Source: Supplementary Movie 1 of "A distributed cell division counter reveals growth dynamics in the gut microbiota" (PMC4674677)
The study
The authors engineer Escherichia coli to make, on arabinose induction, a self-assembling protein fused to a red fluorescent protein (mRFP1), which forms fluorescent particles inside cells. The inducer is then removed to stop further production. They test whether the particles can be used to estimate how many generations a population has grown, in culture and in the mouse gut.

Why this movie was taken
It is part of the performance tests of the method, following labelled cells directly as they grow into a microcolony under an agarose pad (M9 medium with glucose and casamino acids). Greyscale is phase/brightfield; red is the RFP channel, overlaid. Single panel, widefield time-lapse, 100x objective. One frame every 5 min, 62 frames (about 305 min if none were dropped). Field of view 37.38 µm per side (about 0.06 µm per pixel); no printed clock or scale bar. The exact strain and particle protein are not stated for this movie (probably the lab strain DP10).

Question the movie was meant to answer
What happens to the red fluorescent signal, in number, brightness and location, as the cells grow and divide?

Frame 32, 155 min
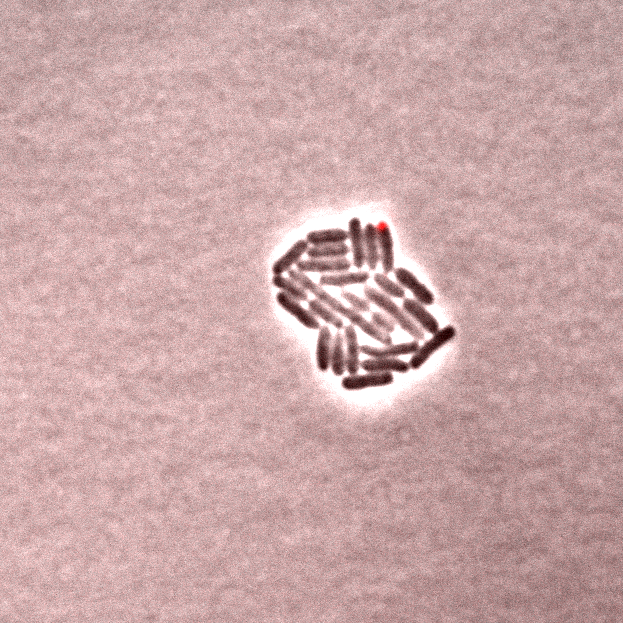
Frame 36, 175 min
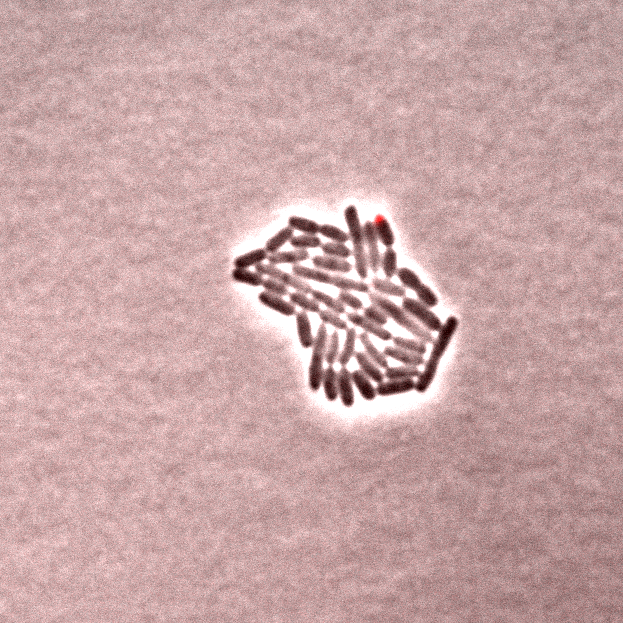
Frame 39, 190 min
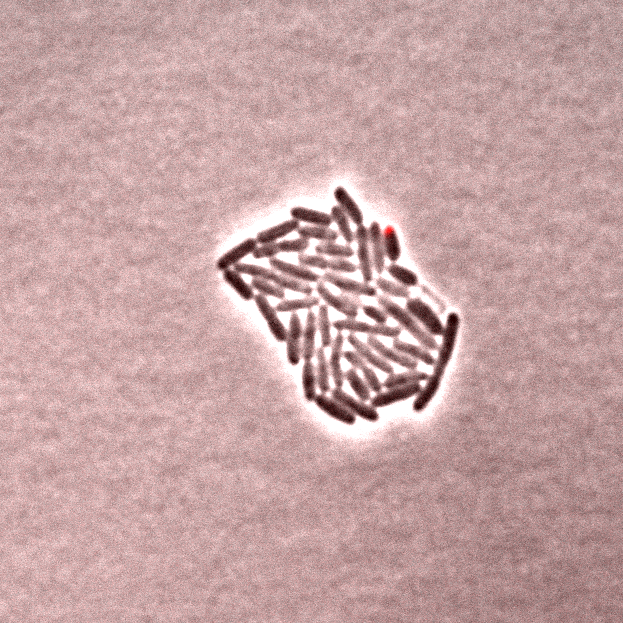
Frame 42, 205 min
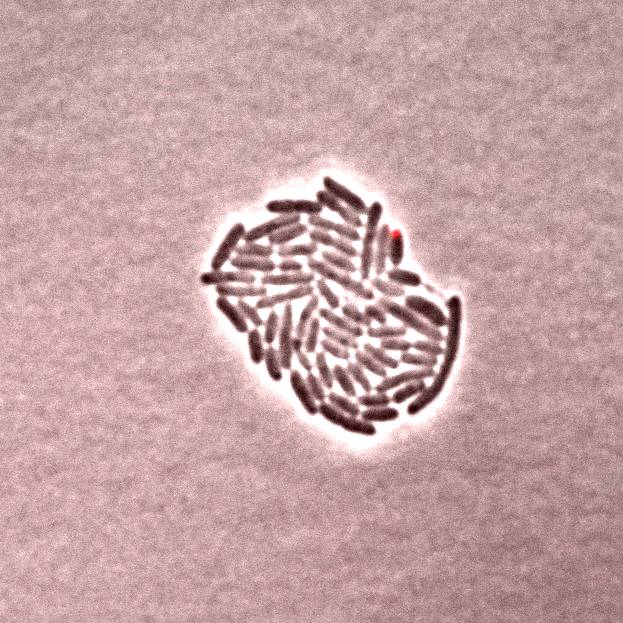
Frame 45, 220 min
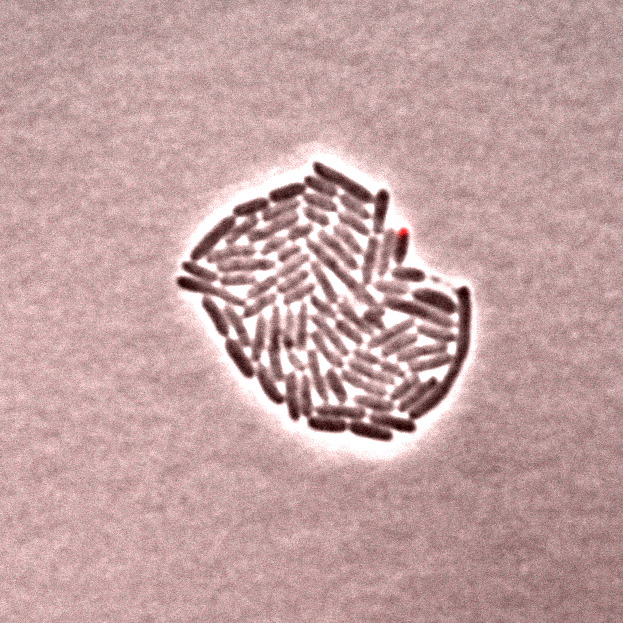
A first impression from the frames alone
A local patch of growth arrest takes in cells with and without the particle, probably including a non-sibling. Seen: the carrier and its probable 170 min sister stay near 2 µm, and the thick rod barely lengthens, while most of the colony keeps doubling. The pale rod against the carrier also looks about 2.5-2.7 µm from roughly 175 to 270 min. It came from the neighbouring side-by-side stack, so it is probably not a close sister. Inference: if that lineage holds, position explains the arrest better than particle burden or recent ancestry. A local diffusible stress is one guess, such as lysis products or peroxide made when mRFP1 is excited; an adhesion defect or bad pad contact is another. Some of these cells stalled before the suspected lysis, so lysis alone does not explain the patch.

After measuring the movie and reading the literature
Growth stalls around, but not only in, carrier
In one growing E. coli colony, the cell holding the red particle and seven particle-free cells near it stopped growing, although they come from about four family branches, while three of their close neighbours grew normally and other stalled cells lay elsewhere; the cause is not known.

The tests that would name a cause (no excitation, light dose, uninduced cells, repeat colonies) cannot be run here, and the two statistical tests are weak. Enrichment of slow cells near the carrier is significant in 2 of 10 windows, uncorrected, and sister pairs agree in only 3 of 6. What follows is one colony.

The reader's observation holds, and the patch is larger than described. Eight cells stall at the notch, seven of them without a particle. The carrier stays at 2.1-2.2 µm for the last 115 min, its sister near 2 µm, and the thick rod at 2.6-2.7 µm from frame 30 to at least 57. The disputed pale rod grows to 3.1 µm by frame 34, then never divides. Its sister stalls near 2 µm. A long rod beside the thick one, probably the undivided second founder, stays near 4.1-4.6 µm from frames 6-8 to 58. Both daughters of a rod that had grown normally against the pale cell stay at 2.7-3.0 µm. A ninth cell slows and lyses at frames 38-39.

These cells fall into about four branches, traced by eye and partly through blurred frames. Five of the eight lie outside the carrier's clade, and the non-carrier cells tested show no red excess. The particle is therefore not the sole cause, nor is one recent ancestor.

Position is not sufficient either. Three cells grew in contact with stalled ones: the pale rod's neighbour at 1.17 per hour, a rod under the founder at 1.18, and the filament. Four stalled cells were verified elsewhere, and one of them had a sister that grew normally. Far from the carrier, 4 of 22 to 12 of 31 measured cells were slow (frames 47, 58).

I favour, at about 0.40, sporadic stalling at raised frequency with stalled cells left side by side. A local effect follows at about 0.33: all three concordant sister pairs lie at the notch. Lysis came too late to start the patch.

The paper does not report this; Fig. 3 plots particle counts and bulk growth. Stalled cells in E. coli microcolonies are known, at about 4.6e-4 (PMC546039). New here is only their number in one colony and a group spanning branches. For the counter, it means that in this movie the particle cell left the dividing pool after about frame 34.

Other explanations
1) Local micro-environment (pad contact, local stress): about 0.33. For: about four branches at one notch; Q's daughters; 3 of 3 concordant sister pairs at the notch; near 5/2 vs far 4/18 at f47. Against: 3 growing cells in contact; 4 verified stalled cells elsewhere; 8 of 10 windows not significant. Pad contact and dose not testable.
2) Spread from stalled or lysed cells by contact or short range: about 0.12. For: rough order Y, A2, then X1, P/P', C/C', then Q's daughters. Against: Q completes a cycle beside P, the filament grows beside A2, a rod grows beneath Y. Lysis (f38-39) came after Y, A2 and P had stalled, so it did not start the patch; it could still have affected Q's daughters.
3) Particle burden or old-pole ageing in the carrier family alone: about 0.05. For: clade A (C, C', X1, A2) all end stalled or lysed. Against: Y, P, P' and two Q daughters, 5 of 8 stalled cells, are outside that clade by eye tracing. No red excess in Y, A2, P', and Q's lower daughter (f47) or P (f36), all within 0.8 SD, versus carrier +8 SD; the display scaling could hide dim signal.
4) Segmentation or focus artefact: below 0.05. Outlines inspected; the same measurement finds fast cells.
Remainder: mixed or unknown. A light effect over the whole field is compatible with any of 1-3 and is untested.

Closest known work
Nearest, opened: PMC546039. In E. coli microcolonies 16 cells (about 4.6e-4) stopped for good, biased to old poles. Same: permanently stalled cells in a growing colony. Different, and what is left as new: eight in one small colony, grouped at a notch across about four branches, next to growing cells. One colony only.
PMC7932692 (opened): compares sister cells with non-sister neighbours in growing cells; no arrest.
PMC6792439 (opened): reviews the argument that fluorescent proteins and strong light cause E. coli ageing; bears on imaging stress.
PMC12802146 (opened): growth falls with the fraction of the cell an aggregate fills; bears only on the carrier.
PMC5856753 (abstract only): polar adhesion shapes microcolonies.
PMC4348357 (abstract only): kin lysis as a danger signal in Pseudomonas.
Searches gave no match for an arrest patch spanning branches; they match titles and abstracts only.

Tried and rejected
- Inherited arrest as a rule: not supported, 3 of 6 traced sister pairs concordant. Births of g1, g3 and g4 could not be traced to a sister.
- Lysis as the trigger: rejected for the start (Y, A2, P stalled before f38-39); not excluded for Q's daughters.
- Particle as sole cause: rejected, 5 of 8 stalled cells outside the carrier's clade.
- One shared recent ancestor: rejected on by-eye lineages.
- Strictly local arrest: rejected, 4 verified stalled cells elsewhere.
- Distance fractions from whole tracks not used: stalled cells give longer tracks. Equal four-frame windows used instead.
- Line profiles are rough; A2 at f27 (3.9 µm) is a failed fit. A check values above about 5 µm are merged objects, and Y at f55-56 (4.0, 3.6) is a partial mask. A check crashed; rerun as a check.

